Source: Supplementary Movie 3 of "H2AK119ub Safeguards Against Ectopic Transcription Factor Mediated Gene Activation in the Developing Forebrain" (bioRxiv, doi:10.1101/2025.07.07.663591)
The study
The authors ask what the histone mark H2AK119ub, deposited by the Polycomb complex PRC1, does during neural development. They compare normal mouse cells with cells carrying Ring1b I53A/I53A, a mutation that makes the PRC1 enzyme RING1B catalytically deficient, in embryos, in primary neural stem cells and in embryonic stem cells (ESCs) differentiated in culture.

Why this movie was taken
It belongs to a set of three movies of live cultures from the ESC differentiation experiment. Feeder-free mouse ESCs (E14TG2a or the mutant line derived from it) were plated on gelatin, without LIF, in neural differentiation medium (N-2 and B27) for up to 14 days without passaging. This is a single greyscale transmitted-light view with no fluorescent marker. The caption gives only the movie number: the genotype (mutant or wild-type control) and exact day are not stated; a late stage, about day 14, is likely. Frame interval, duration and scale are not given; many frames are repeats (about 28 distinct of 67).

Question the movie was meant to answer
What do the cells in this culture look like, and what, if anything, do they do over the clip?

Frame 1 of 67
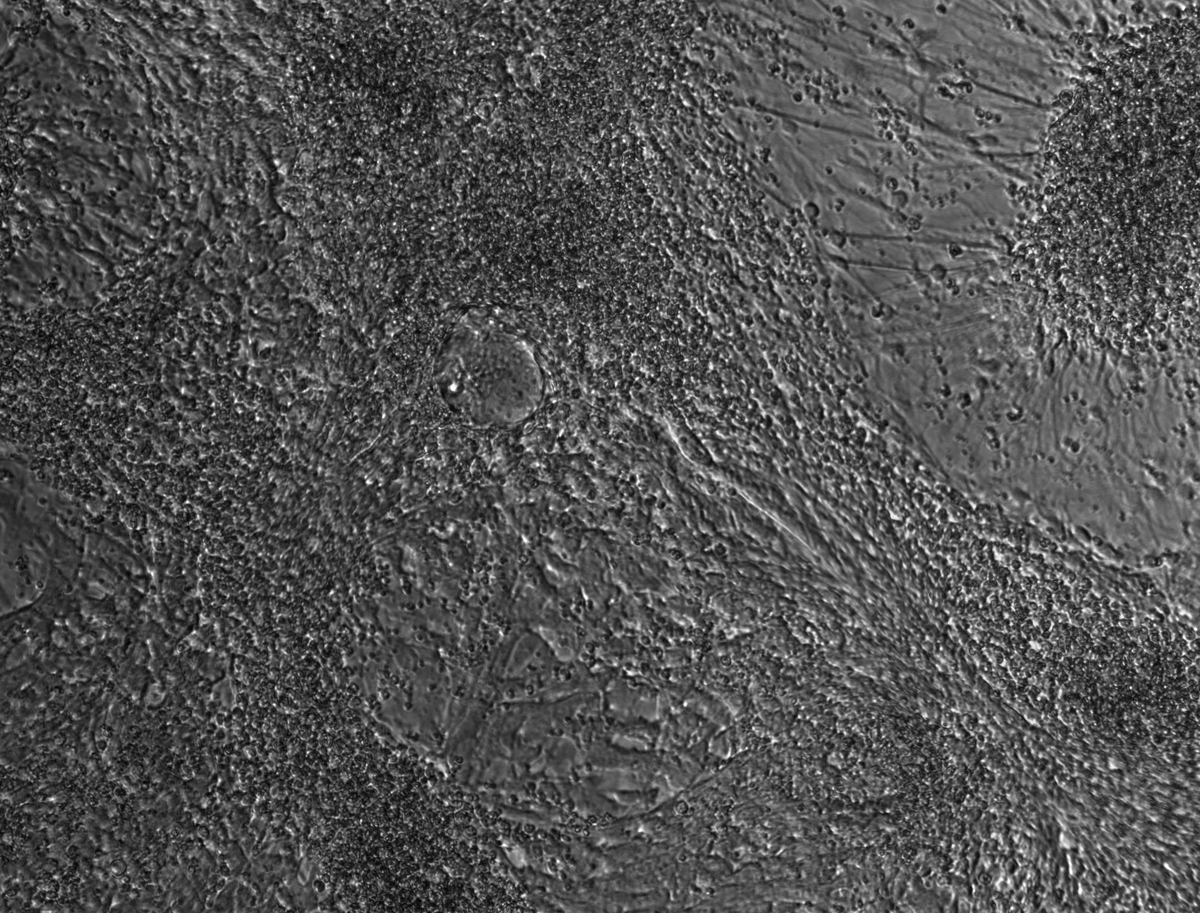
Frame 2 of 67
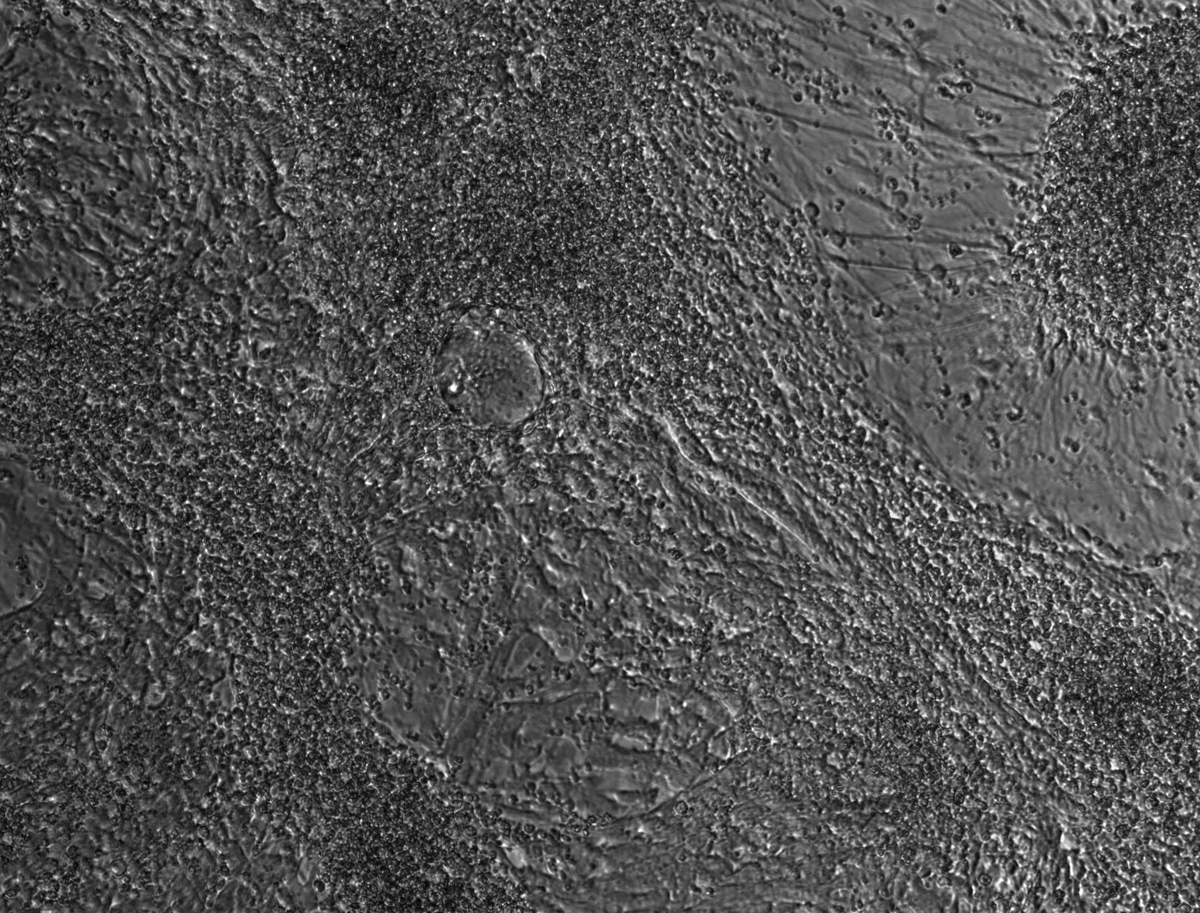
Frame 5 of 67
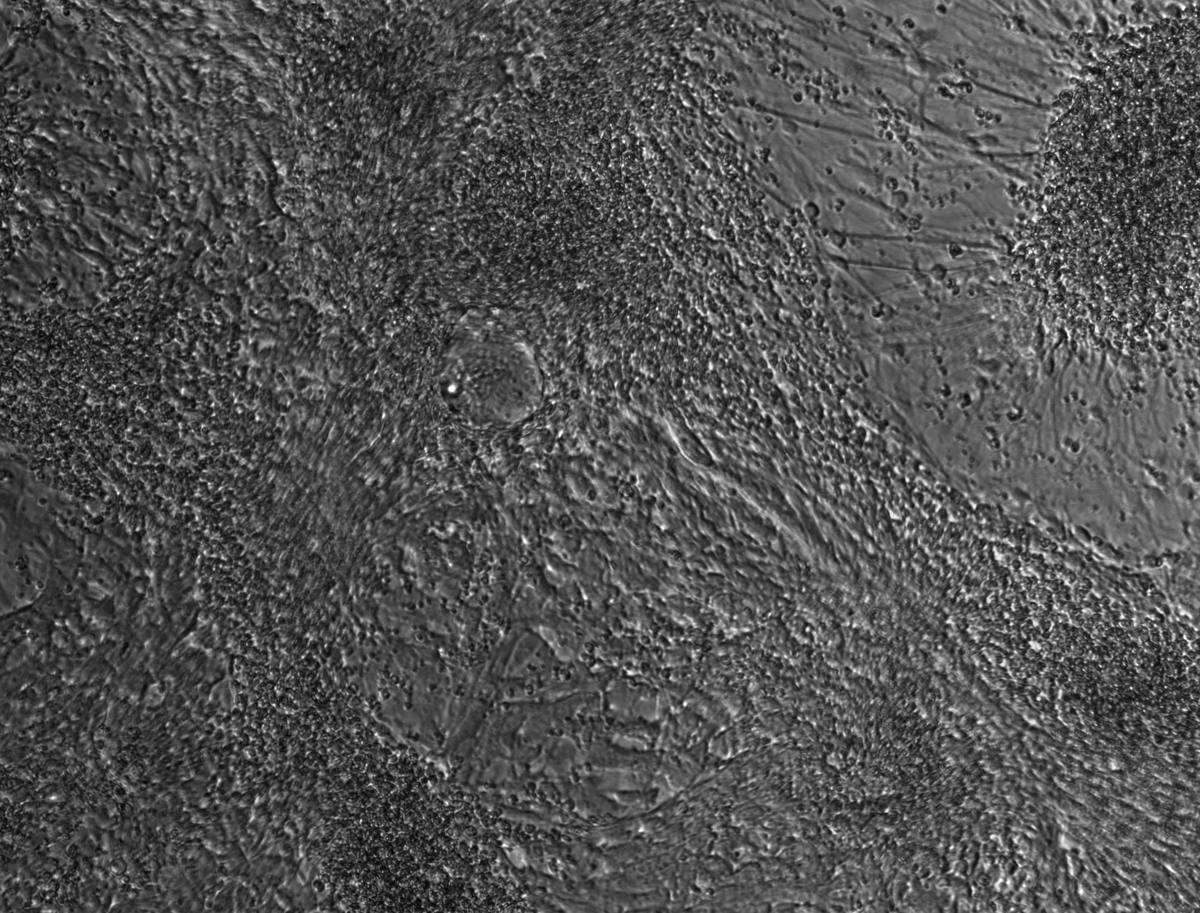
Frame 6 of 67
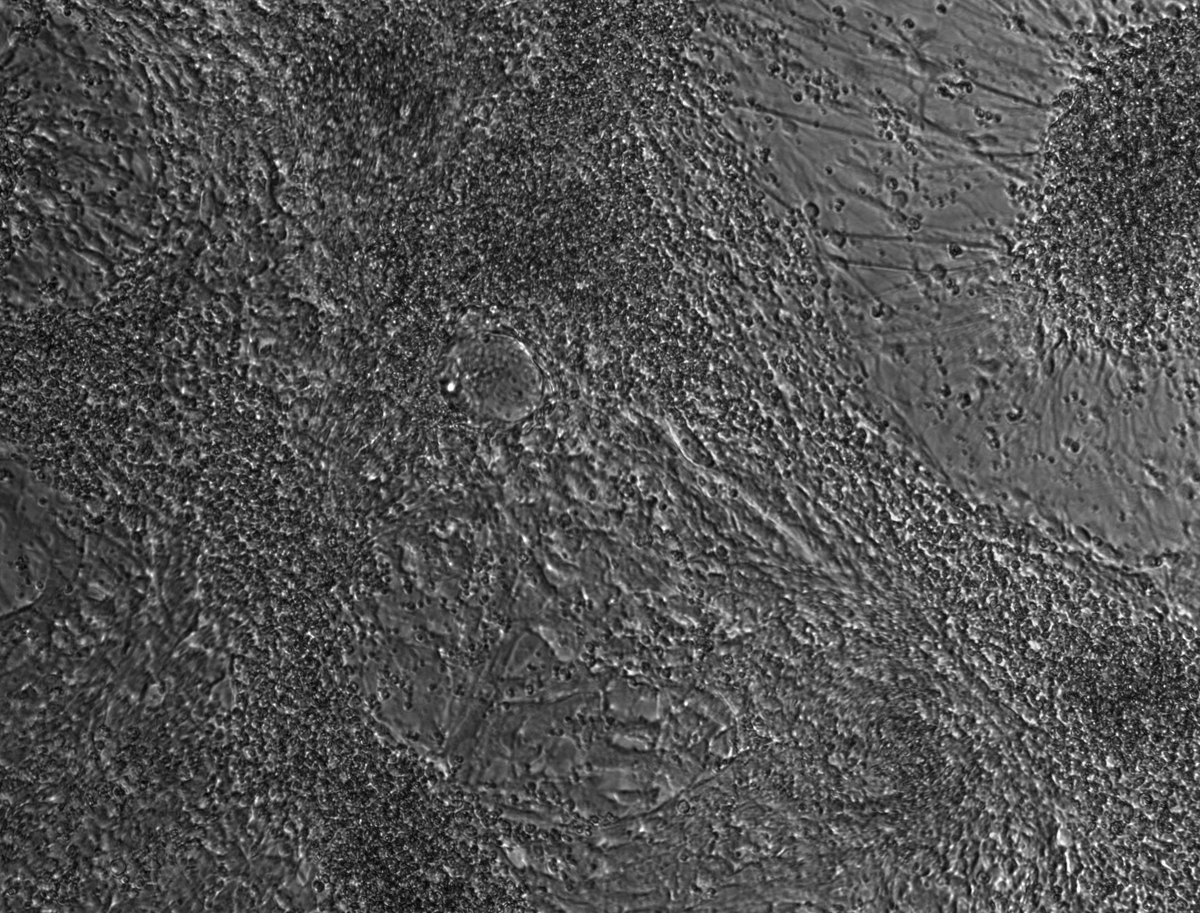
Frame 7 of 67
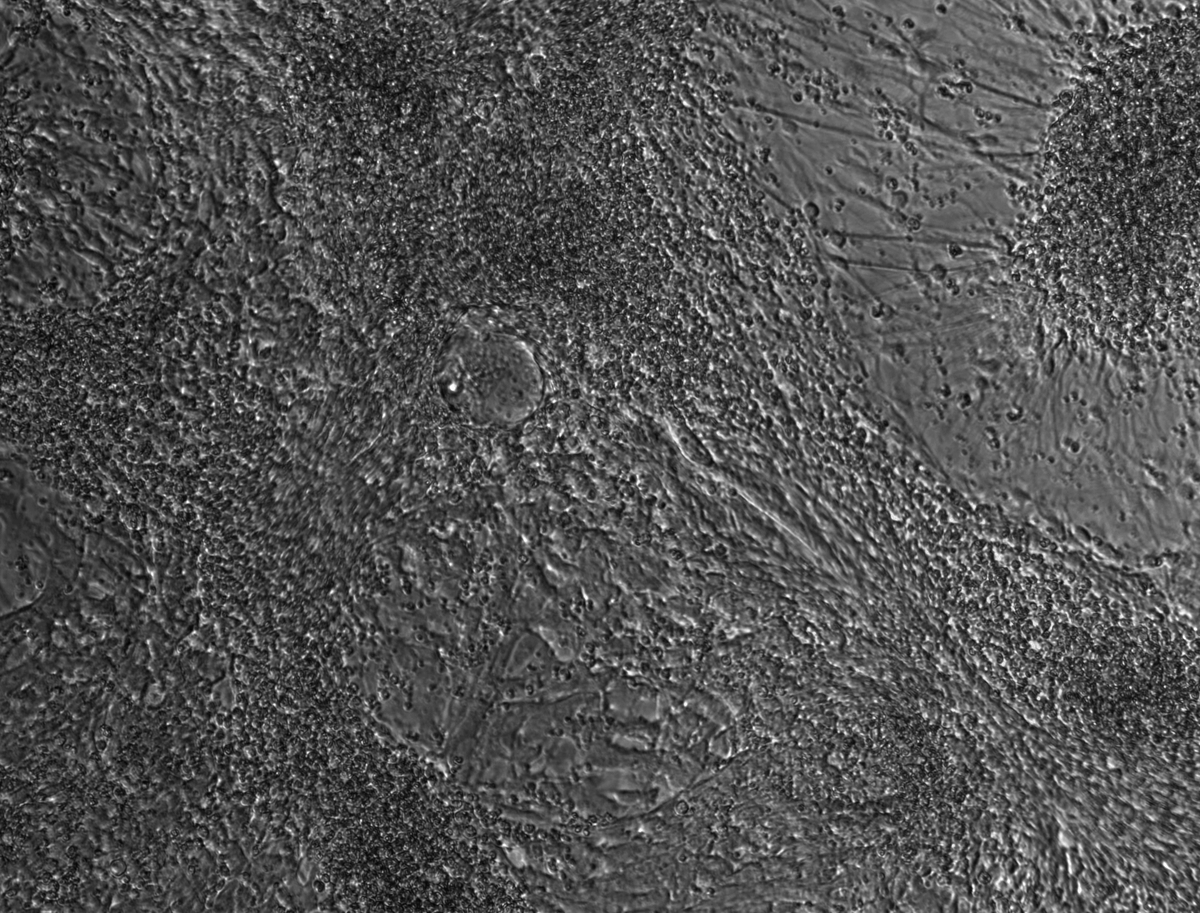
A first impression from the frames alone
Coordinated, rhythmic, heart-like beating in a culture directed toward neural fate. Seen: broad bouts of motion begin at about frames 5, 12, 18 and 25, frame 1 shows the tail of an earlier one, and cells return to their resting places between bouts. The flat sheet stays sharp, which excludes a stage jolt. Known: regular, near-synchronous beating is typical of electrically coupled cardiac muscle, a mesodermal fate not expected from N-2/B27 neural differentiation. PRC1 normally helps to silence genes of other lineages. Inferred: part of this culture has probably become cardiac-like muscle, and weakened H2AK119ub-dependent silencing could be why. Genotype is not stated and no lineage marker was imaged, so neither fate nor cause is shown.

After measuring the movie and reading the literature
Nerve-directed mouse stem cells beat like heart
In all three films, patches of mouse stem-cell culture that was being steered towards nerve cells contract together rhythmically like heart muscle; this is real, but the authors already report it as an effect of their Polycomb mutation.

The tissue in Supplementary Movie 3 does beat, and so does tissue in the other two movies: 3 of 3. Measured against a resting frame, 48% of image blocks in Movie 3 move; their mean displacement rises to about 2.6 px in each contraction and averages 0.13 px between them. A preselected box on the flat sheet averages 0.10 px, with one stray block value of 1.28 px. Nine beats recur about every 6.7 frames, with an autocorrelation of 0.72 against 0.47 for shuffled data, and peak maps are nearly the same from beat to beat. Intervals do vary, from 5.7 to 7.9 frames. The first reader's frames are right, and so is the exclusion of a stage jolt.

What looks like a double beat at frames 52-56 is a replay: frame 54 repeats 52 and frame 55 repeats 53.

What is not tested comes first for the cause. No supplied movie is a still control and none is labelled by genotype. I found no sarcomere stain, calcium trace, drug test or rescue, and the ESC mutant is described as one derivative line. The statement that wild-type cultures do not beat rests on the authors' text.

Even so, heart-like muscle is the best explanation. Wide, near-synchronous, repeatable contraction without stimulation is what coupled heart muscle does (established knowledge), and day-14 mutant RNA shows Myl3, Gata4 and heart-development terms. Activating Gata6, Sox7 and Snai1 in wild type raises the same genes, but those figures show cobblestone cells, not beating.

None of this is new. The source describes contractile clusters resembling cardiomyocytes in mutant but not control cultures, and cites these movies. Loss of RYBP, another PRC1 component, also derepresses non-neural genes during neural differentiation, although Rybp-null cells fail to make contracting heart cells in cardiac medium.

One feature I did not find in the paper is in Movie 2 only. The lower part of a band contracts 4.04 frames after the upper, in 3 of 3 beats: 27 of 28 lower blocks lag by 3-5 frames, and 54 of 54 upper blocks are within one frame. Movie 1 shows no such split (105 of 109 blocks within one frame), so it is not general. It looks like two muscle domains joined by a slow junction, which is inferred from one unlabelled field without a time scale. Timing offsets between beating areas are known in heart-cell cultures, so this is a modest addition.

Verdict: observation confirmed, cause only partly supported, already in the source paper.

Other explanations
1. Skeletal muscle, spontaneous or nerve-driven, about 6%; no nicotinic-blocker test exists. For: 'striated muscle' term, neurites present. Against: near-synchronous wide sheet, same map each beat, named genes mainly cardiac.
2. Smooth-muscle or non-muscle contraction, about 3%. For: vascular terms are up. Against: repeated brisk beats with full resets; absolute speed unknown.
3. Passive stretch of bystander tissue: likely for part of the 48% moving area, so true muscle area may be smaller. Active muscle is still needed.
4. Stage jolt, focus pulse or codec artefact: rejected for the beating; accepted for the false doublet at frames 52-56.
5. Drift of the mutant ESC line or density differences rather than H2AK119ub: about 25-30%. For: one derivative line. Against: non-neural genes also up in primary I53A neural stem cells.
6. Occasional beating in wild-type cultures: not excluded by the movies; contradicted by the authors' text, for which I found no counts.

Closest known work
Nearest: source preprint 10.1101/2025.07.07.663591 (opened): same observation, interpretation and movies. Left as new: only numbers (period, moving area), the duplicated frames and the two-domain delay in Movie 2.
PMC10630410 (passages opened): Rybp knockout impairs ESC neural differentiation and derepresses non-neuroectoderm genes. Same: PRC1 guards neural fate. Differs: other subunit; no beating in the passages returned.
PMC6895104 (passages opened): measures synchrony and propagation between contraction origins in beating cardiomyocyte cultures. Same: kind of measurement and timing offsets between beating areas. Differs: not PRC1 mutant or neural culture.
PMC4579347 (passage opened): I53A embryos at E15.5 had oedema, suggesting cardiovascular defects. Differs: embryo.
PMC7033561 (passages opened): catalytic RING1B loss derepresses PRC1 targets in ESCs; no beating result in passages returned.
PMC5385539 (passages opened): Pcgf1 loss lowers mesoderm and ectoderm genes; opposite direction.
PMC9905990 (passages opened): Rybp-null ESCs fail to form contractile cardiomyocytes in cardiac conditions; evidence against a simple 'less PRC1, more heart' rule.
PMC9821219 (not opened; search text only): Snap29-deficient ESCs enhance cardiomyocyte differentiation.

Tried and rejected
Stage drift or jolt: rejected. Premature double beat at frames 52-56: rejected, duplicated frames. Interval variability in Movie 3 (5.7-7.9 frames): not claimed, sampling may be uneven. Conduction wave in Movie 3: lags reproducible but confounded by beat shape. Two-domain delay as a general property: rejected, absent in Movie 1. Movies 1-2 as still wild-type controls: rejected, both beat. Comparing rates between movies: not possible without frame times. First optical-flow run returned nothing and is not used.

